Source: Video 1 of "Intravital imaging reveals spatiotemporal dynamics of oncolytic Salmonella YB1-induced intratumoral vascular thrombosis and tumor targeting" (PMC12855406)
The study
The authors implant human MDA-MB-231 breast cancer cells, labelled with nuclear tdTomato (red), under a dorsal skin-fold window chamber in nude mice. They inject EGFP-labelled YB1, whose survival is restricted to low-oxygen conditions, into the bloodstream and film tumour, vessels and bacteria in the living animal with a Nikon inverted microscope.

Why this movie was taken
It is one of several examples of tumour-associated vessels filmed after intravenous injection of YB1 (5×10^7 cfu in the early-phase experiments). The caption calls it a case of "Shoulder Structure", the authors' term for vessels with a rough, irregular lumen and endothelial protrusions. It is a single panel that appears to be the green channel, where EGFP marks bacteria; tumour-cell red is not shown. The early-phase imaging covers roughly the first 30 min after injection, but this movie's exact start time, frame interval and scale are not given. No clock or scale bar is printed.

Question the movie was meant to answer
How do the bacteria behave in tumour-associated vessels of this shape, and does anything change in the vessels or their blood flow during filming?

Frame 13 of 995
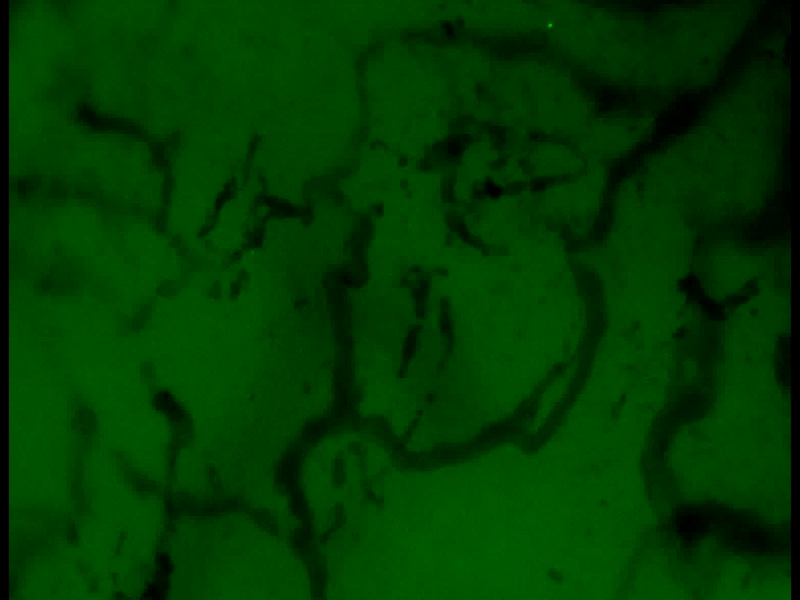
Tumour vessels supply this tissue with blood, and they appear as dark channels because haemoglobin in packed red cells probably absorbs light, while the surrounding tissue gives a diffuse background, likely autofluorescence. A perfused network should carry red cells, plasma and injected YB1 together from feeding vessels through capillaries to draining veins. The bacteria arrive as passive cargo, and can stay only if they adhere to endothelium or lodge where flow is slow. YB1 was engineered to persist only in low oxygen, so blood is a route for it rather than a home; the test here is whether irregular walls catch bacteria and whether flow changes.

At this point the network is disorganised, as is common in tumours: tortuous vessels of uneven calibre loop around the central tissue, one splits and rejoins along the lower right of the loop, and others bend sharply. The larger vessels hold continuous blood columns. Between them lie short, broken dark segments, which may be capillaries with intermittent or stalled red-cell columns, vessels dipping out of focus, or small pools of leaked blood. Bacteria are scarce: one bright point beside the upper vessel, and a fainter one near the left cluster of fragments, are probably EGFP-labelled YB1. A single frame cannot show whether they are moving or attached, or whether blood is flowing.

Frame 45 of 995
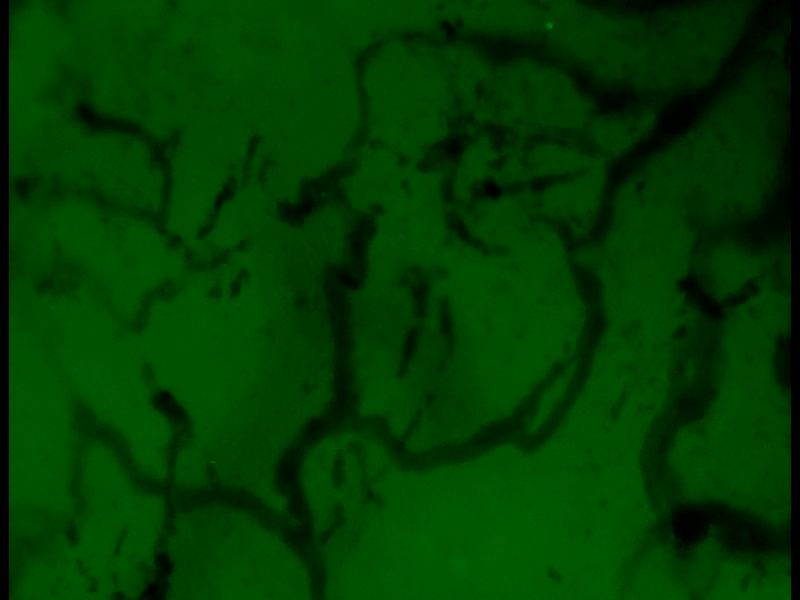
Red-cell columns are shifting through the smaller vessels, so at least part of this network has intermittent flow rather than none. At the lower left, a patchy branch fills into a continuous vessel, most likely because red cells re-enter a lumen that held mainly plasma; that is too quick for new vessel growth. In the left cluster, a column pulls away from its lower-left end toward the neighbouring vessel, and red cells then advance into the path behind it. This suggests a small pressure difference has restarted a stalled capillary, and makes leaked blood unlikely for those fragments, though the central ones barely change.

The YB1 there creeps at first, then moves farther with the column; the faint point in the adjoining vessel is probably the same bacterium, carried by blood. By contrast, the YB1 by the upper vessel holds its position, as does a new faint one near the refilled branch, consistent with adhesion or lodging. Neither shows that bacteria caused the flow change.

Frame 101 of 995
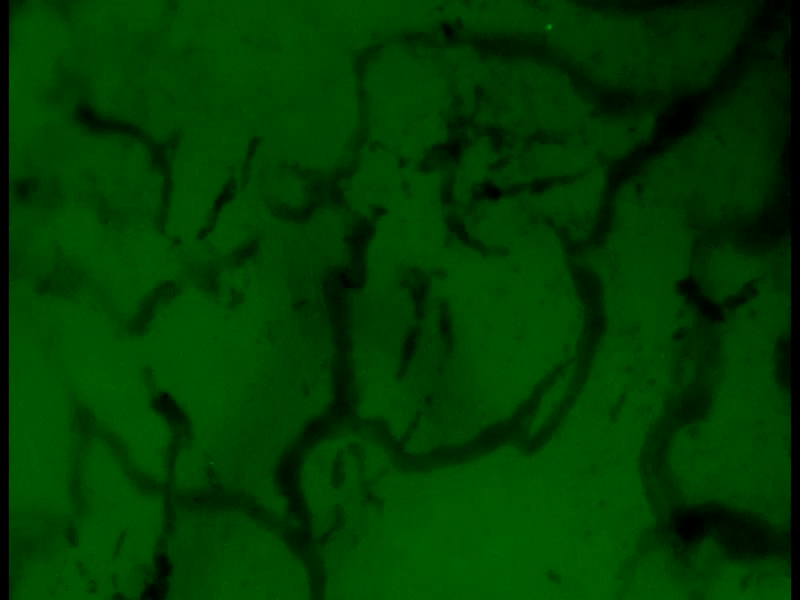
Red cells start moving through the left capillary cluster, so the blockage there was temporary. The stalled fragments of the small loop drift off together soon after frame 45, and from about frame 50 short groups of red cells run through its outer limb, entering from the left branch and leaving toward the upper vessel. The packed column below the upper vessel is flushed into two curved limbs, so its blunt end was a red-cell front and not the end of the vessel. A rise in driving pressure, or loosening of the packed cells, could have released it. The side branch from the far left pales as this happens, as expected when red cells are shared unequally at branch points; it may still carry plasma.

The large central vessel is fast at this stage. One bright YB1 probably travels its whole length in about six frames, from the junction with the lower vessel, round the bend and almost to the irregular upper end, at roughly one vessel width per frame. It does not stop at the irregular wall. Blood therefore runs up this vessel, and its upper end must have an outlet, although none is clearly seen.

The YB1 beside the upper vessel and the fainter one by the lower-left branch remain in place, which strengthens the case for retention. The central fragments barely change, and nothing links the restart to bacteria.

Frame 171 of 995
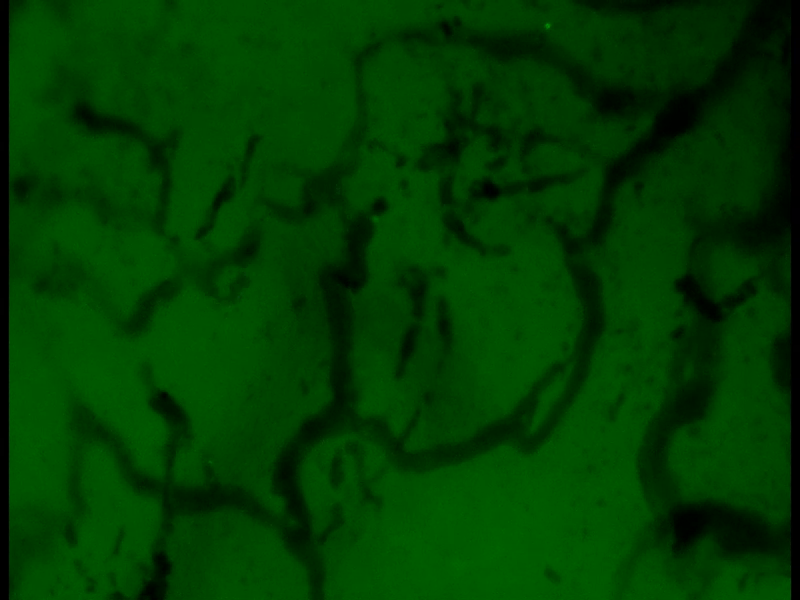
A dense plug begins to form where the large central vessel ends, probably the first sign of trouble with its outflow. The small patch at its irregular upper tip rounds up and darkens steadily from about frame 115 and becomes separated from the main column by a paler gap. Red cells packing at a narrow or sticky outlet would do this; platelets or fibrin could also take part, but neither is labelled.

A bright YB1 appears only near the end, in that gap beside the plug, and holds there for the last few frames. The plug was already growing when this bacterium was first seen, so its arrival is more easily read as trapping at a failing outlet than as the start of the plug, although an unseen bacterium could have come earlier. Another bacterium-like point, seen in two successive views along the arched capillary above the central tissue, moves toward the large right-hand vessel and is gone, so that capillary is perfused.

In the left cluster, the upper arc of the looping path stays paler while the lower route carries most red cells, and the far-left side branch regains a faint column. The small loop keeps passing short groups of red cells. The YB1 by the upper vessel and the fainter one by the lower-left branch hold position, favouring retention. The larger vessels keep their course and calibre.

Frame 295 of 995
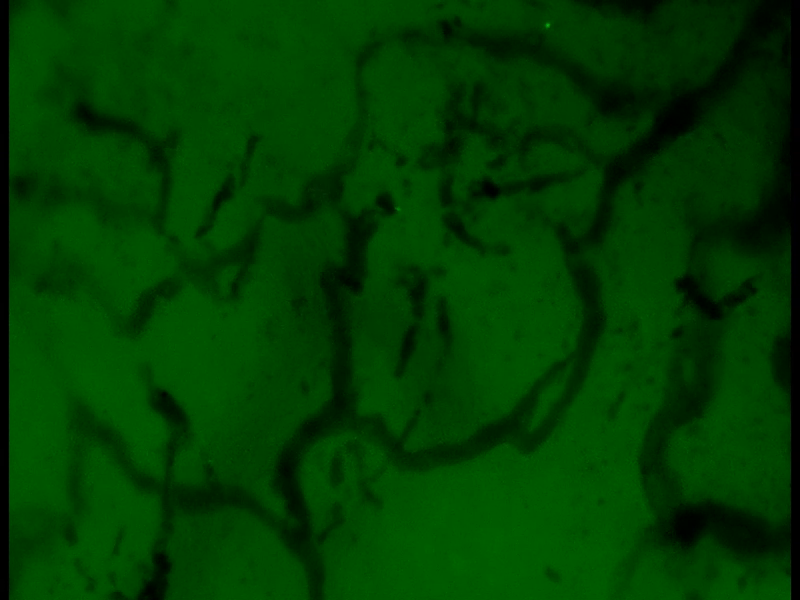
The plug at the tip of the large central vessel keeps growing, and the YB1 caught there shifts slowly beside it. The plug darkens steadily and broadens toward the far side, while the bacterium slides around its lower edge by about one vessel width over more than 100 frames. That is over a hundred times slower than the YB1 that ran up this vessel earlier. The bacterium is therefore not in free flow; it is probably stuck to the plug or wall and pushed along as red cells pack in, although weak, repeatedly broken contacts or carriage by an unseen leukocyte would also fit. The main column below it remains full.

Elsewhere the small vessels are perfused. In the left cluster, the outer limb of the small loop lightens and darkens from one moment to the next as groups of red cells run through it in one direction, so an empty-looking limb marks a gap between groups and not a reversal. Above the central tissue, the arched capillary carries a more continuous column to the large right-hand vessel.

The YB1 beside the upper vessel remains fixed. The lower-left one becomes too faint to judge, as focus change or release would both allow. Bacterial blockage is not needed to explain the flow changes in the capillaries.

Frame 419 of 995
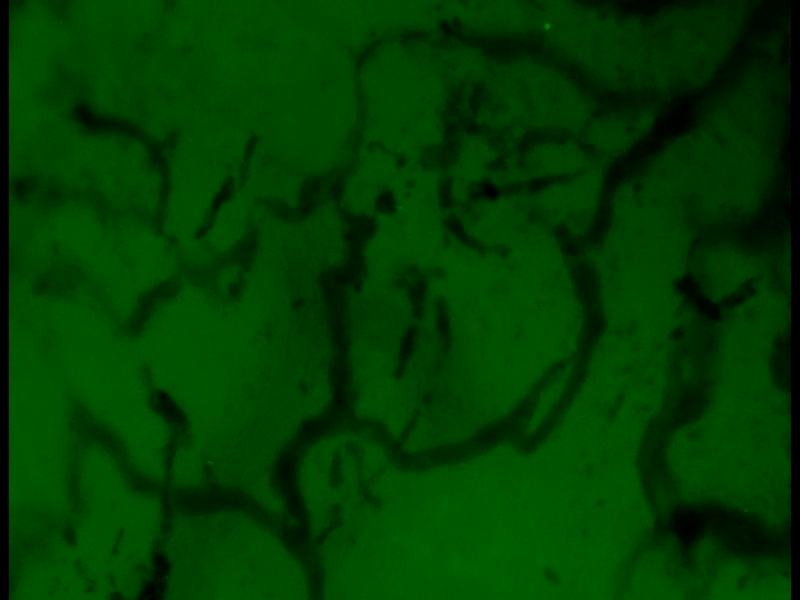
YB1 now reveal the direction of flow in several vessels, because repeated passers are carried through them. One runs along the arched capillary into the large right-hand vessel. Another crosses the left cluster and enters the path leading to the upper vessel, while a third enters that cluster along the left branch. Others climb the winding far-right vessel, and one sweeps along the lower looping vessel away from the junction with the central vessel. Each is gone within a few frames, as expected of cells in transit, and none stops in view.

Red-cell delivery is uneven even where flow is quick. The far-right vessel breaks from a fairly even column into dense clumps with paler, probably plasma-rich gaps, then becomes more uniform again, along an unchanged course. Since bacteria cross it in a few frames, groups of red cells arriving unevenly fit better than stagnation or fixed clot. The arched capillary's right end also lightens and darkens as such groups pass.

The plug at the tip of the central vessel darkens a little more. The YB1 beside it dims but ends almost where it was, so it is probably held and slightly out of focus. The YB1 by the upper vessel stays fixed, and the lower-left one is detectable again at its earlier site, so its fading did not mean release. No bacterial build-up is visible.

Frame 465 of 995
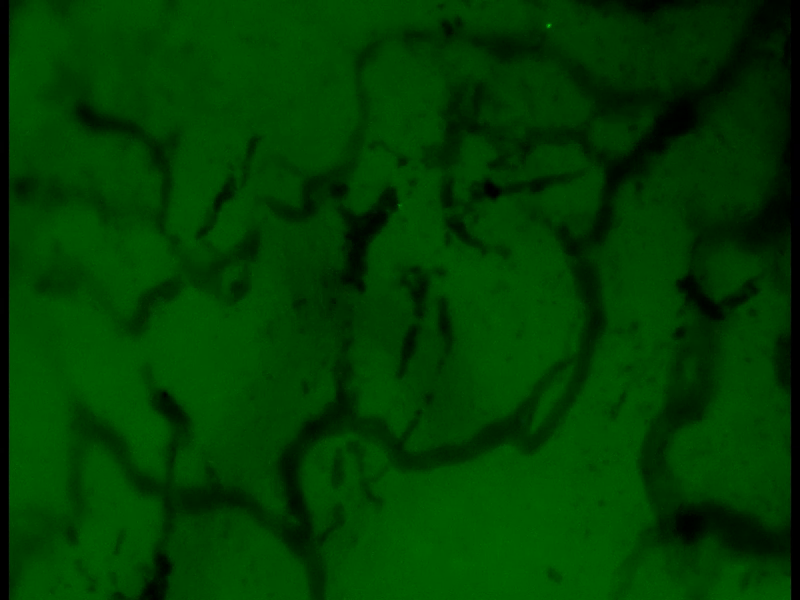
The large central vessel now loses much of its red-cell column, the biggest flow disturbance so far. From about frame 440 a pale zone opens at its mouth on the lower vessel and climbs, while the red cells above draw together and join the plug at the upper tip as one dense mass. Features in the column all move upward, but much more slowly than the bacterium that ran up here early on, so outflow through the tip has probably fallen sharply. This would also explain the pallor: at branch points red cells preferentially enter the faster branch (PMC11480766), so a slow side branch next to a busy vessel draws mostly plasma. By the end a few red cells are entering again from the mouth.

A packed red-cell plug at the tip, with or without platelets and fibrin, would account for both the slowing and the packing; narrowing of the pale stretch cannot yet be excluded. The lower vessel stays filled.

The YB1 beside the plug stays put as the column reaches it, favouring retention. One visible bacterium is unlikely to plug so wide a vessel, and the plug was growing before it appeared. Meanwhile other YB1 pass along the arched capillary into the right-hand vessel and along the large vessel below the far-right one, so delivery continues. The upper YB1 remains fixed; the lower-left one is again hard to detect.

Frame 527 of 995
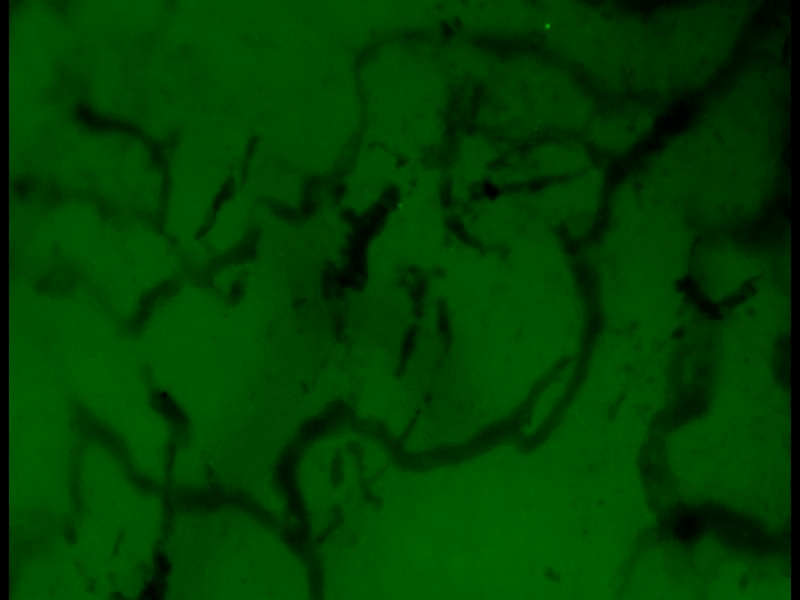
The large central vessel fills once more and then empties for longer, with blood moving up it throughout. Red cells re-entering from the lower vessel advance behind the pale, plasma-rich pocket, which is carried upward and reaches the irregular end near frame 487, leaving the column continuous for a short time. From about frame 495 plasma enters at the mouth again, and the last red cells climb into the dense mass at the top. The column is therefore not shunting back and forth: two pockets of plasma enter one after the other in the same direction, the second moving about three times more slowly than the first.

Refilling to nearly full width argues against lasting narrowing of the pale stretch. Growing resistance at the tip is more likely, because the mass gets denser with each arrival while plasma evidently still escapes, through or around the packed cells, by a branch out of view, or across a leaky wall. A fall in driving pressure would slow the flow too, but would not by itself pack the cells at that end.

The YB1 beside the mass stays put as red cells thin and return next to it, and the upper YB1 is still fixed. A YB1 passes through the small left loop toward the upper vessel, so flow continues there. The far-right vessel again breaks into clumps, but no bacteria gather at the central mass.

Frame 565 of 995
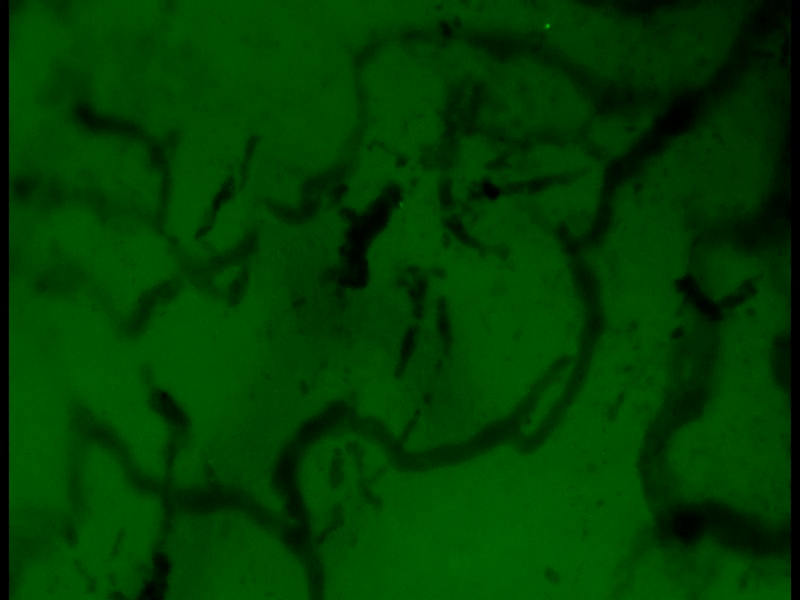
The large central vessel becomes a slow filter: plasma still creeps up it, and the red cells it brings stay behind at the irregular upper end. The ragged tail of the column is gathered upward into a compact mass with a blunt lower front, and single clumps of red cells continue to climb the cleared stretch toward it. They move far more slowly than before the first emptying, but always upward, so the pressures at the two ends have not balanced. The stretch never refills because few red cells now enter from the lower vessel.

The mass is darker than the original flowing column, as expected if plasma leaves and red cells concentrate. A red-cell plug, possibly reinforced by fibrin or platelets, fits this; what holds it cannot be read here.

Flow elsewhere carries on. The arched capillary varies between patchy and full as red cells pass through to the right-hand vessel, and the far-right vessel returns to a more even column, so the failure is local. The YB1 beside the packed end and the one by the upper vessel remain fixed. No bacteria gather at the mass, so retention coincides with stasis here without showing that it caused it.

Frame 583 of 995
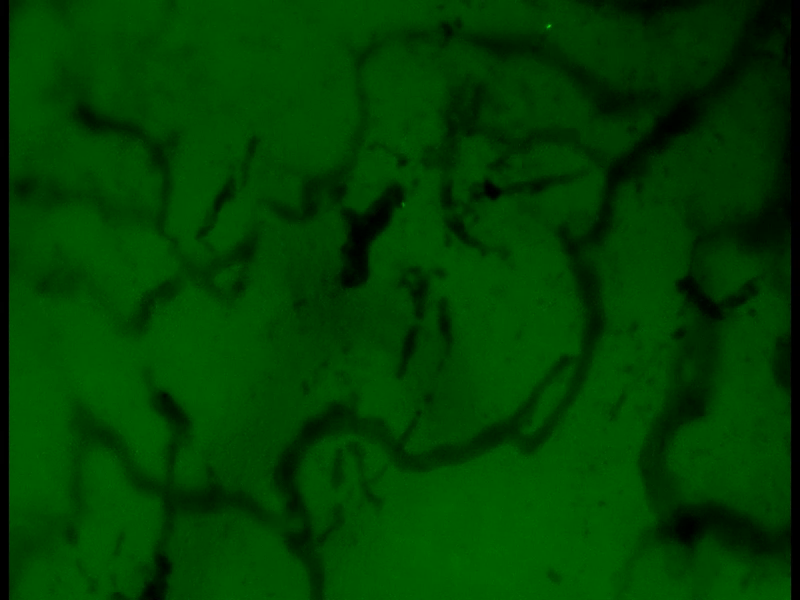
The packed red cells at the irregular upper end of the large central vessel hold their place while a very thin supply reaches them from below. Their blunt lower front does not advance or retreat and the stretch below stays mostly clear, yet isolated red-cell clumps still creep up it. Balanced pressures would leave such clumps still, so a weak upward plasma flow persists and the mass resists it. A loose plug that lets plasma seep past or through it fits better than a perfect seal. The mass grows slightly denser and more forked along its sides, as cells settle at its margin.

Red-cell delivery continues nearby: the arched capillary remains linked to the right-hand vessel, and the small left loop passes groups of red cells with pale gaps between them. In the far-right vessel a small pale patch in the upper stretch keeps the same place, while the rest of the column varies little. Perfusion has therefore not stopped generally.

The YB1 beside the packed end and the one by the upper vessel both hold position, and no new bacteria are evident at the stalled mass, so accumulation of visible YB1 does not explain the persistent stasis.

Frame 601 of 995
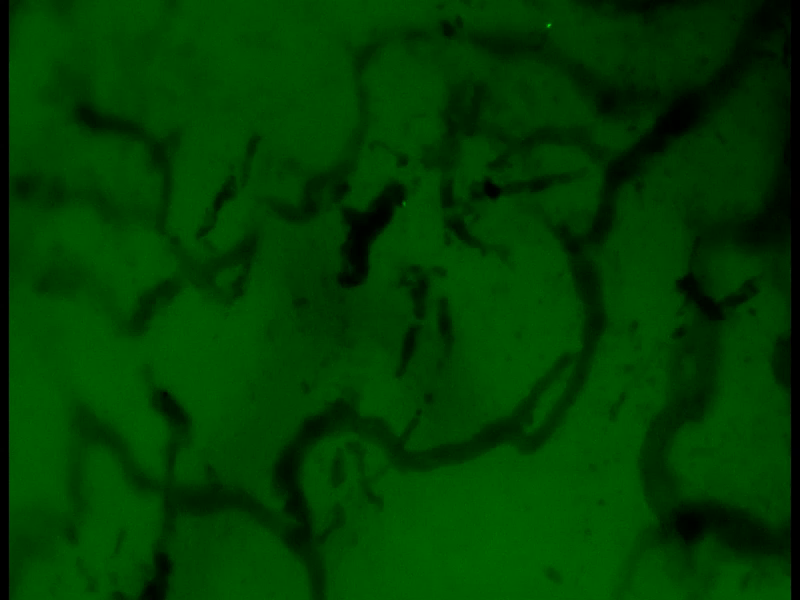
The plug in the large central vessel persists: its packed red cells keep nearly the same forked outline and blunt lower front, while a few red cells still drift up the cleared stretch toward it. Because they keep moving in one direction, a simple balance of pressures does not fit; resistance at the packed end does. The mass darkens a little more in its upper part while its lower tip begins to loosen at the edge, as expected of a deformable red-cell aggregate, but no fibrin or platelet marker is available to exclude clot.

Around it, red cells keep moving. The small left loop's outer limb gathers a dense clump at its bend, which then spreads out until the limb is thinly filled again, as expected if short groups of red cells pass through an open capillary. The far-right vessel ends with a more even column, while the arched capillary stays connected. The upper vessel's column seems to pale just beyond the fixed YB1, probably fewer red cells there, though a slight focus change could contribute.

Both retained YB1 hold position and no others gather, so unsteady delivery continues without visible bacterial build-up.

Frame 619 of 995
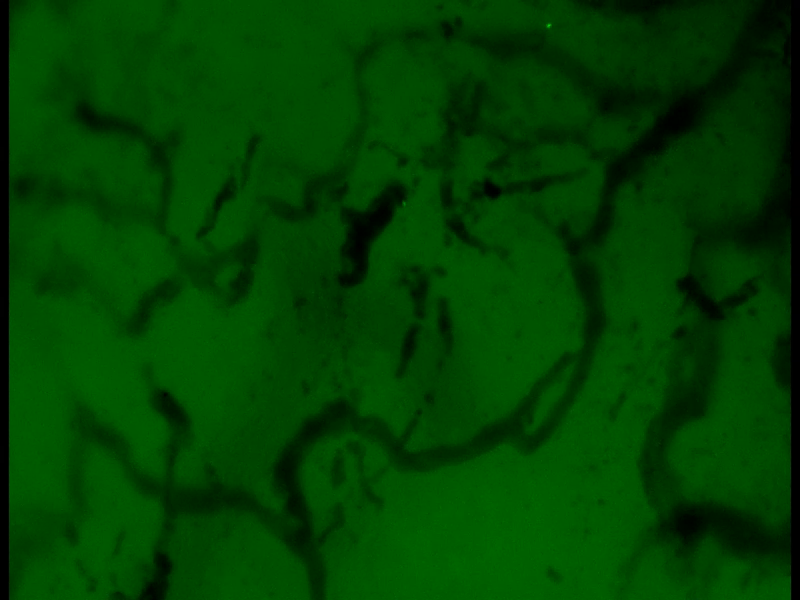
The thin trickle of red cells up the large central vessel becomes easier to see, which shows that its lumen is still open. A broken line of small dark clumps stretches between the vessel below and the blunt front of the mass. The clumps travel upward, at about one vessel width in 25 frames, so they are arriving from the lower vessel and not being shed from the packed cells. This is a slight thickening of a supply that never quite ceased. The mass traps what arrives; its lower tip becomes notched and partly hollow while the rest barely moves, so weak plasma flow past or through a loose plug fits better than a sealed one.

Such a trickle is probably mostly plasma because the lower vessel's faster stream carries the red cells past the mouth. Tissue that relied on this vessel may therefore receive little oxygen, a condition that would suit YB1, but oxygen is not measured here.

Red-cell sharing continues elsewhere: the small left loop's outer limb fills more densely, while the arched capillary stays connected, then pales at the end. Both retained YB1 hold position and no others appear at the mass.

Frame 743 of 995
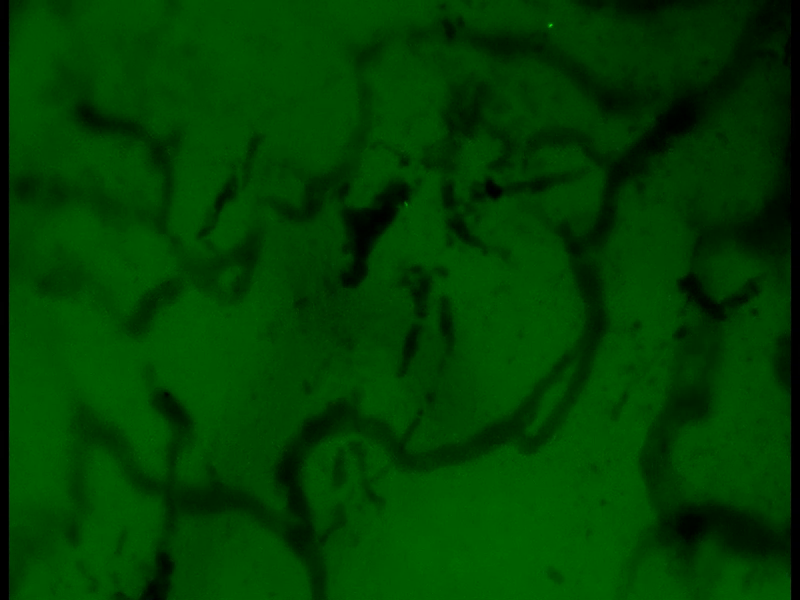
The trapped red cells in the large central vessel rearrange without leaving. Early in the interval the forked mass draws into a wedge, broad at the top and narrow at its lower tip, and then largely keeps that shape. Its lower front stays in place. A mass that deforms but does not travel fits a packed red-cell plug better than a rigid clot, though shape alone cannot rule out fibrin or platelets. Sparse red cells continue to climb the cleared stretch, more and more slowly, and by the end they take about 50 frames to cover one vessel width. The remaining plasma flow is therefore dwindling, as resistance at the packed end would produce.

Neighbouring vessels stay perfused. The arched capillary varies from pale to dense and ends with a continuous column to the right-hand vessel; two successive sightings of a YB1 along it point toward that vessel. The small left loop's outer limb thins between groups of red cells, and the far-right vessel becomes somewhat paler along an unchanged course.

A faint point, probably YB1, is also seen once where the lower-right vessel splits, and another at the lower end of the far-right vessel, consistent with transit. Both retained YB1 stay fixed and no others gather at the mass, so prolonged stasis has not led to visible bacterial build-up.

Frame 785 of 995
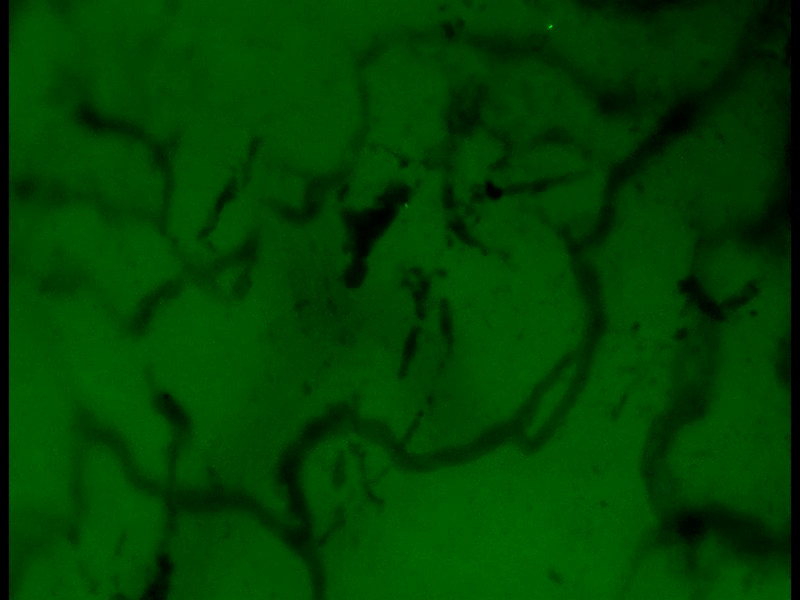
Little changes in the system over this stretch: the large central vessel stays plugged while its neighbours carry red cells in uneven groups. The arched capillary remains linked to the right-hand vessel through most of the interval, and its right end pales only in the last few frames, when the upper vessel's column beyond the fixed YB1 also looks slightly paler. Such a short dip is what a gap between groups of red cells, or a slight focus change, would produce, and it is too brief to show a fall in supply or separate blockages. The right-hand vessel keeps its calibre.

The small left loop's outer limb continues to pass groups of red cells. A faint point, probably YB1, crosses from that loop into the path toward the upper vessel within about two frames, as expected for transit through an open capillary.

The plug of red cells in the central vessel barely moves, apart from a slightly rounder lower tip, and the few red cells below it creep upward extremely slowly. A loose, seeping plug remains plausible. Both retained YB1 hold position. The pale part of the upper vessel lies near one of them, but that YB1 was fixed there long before, so proximity alone does not make it the cause.

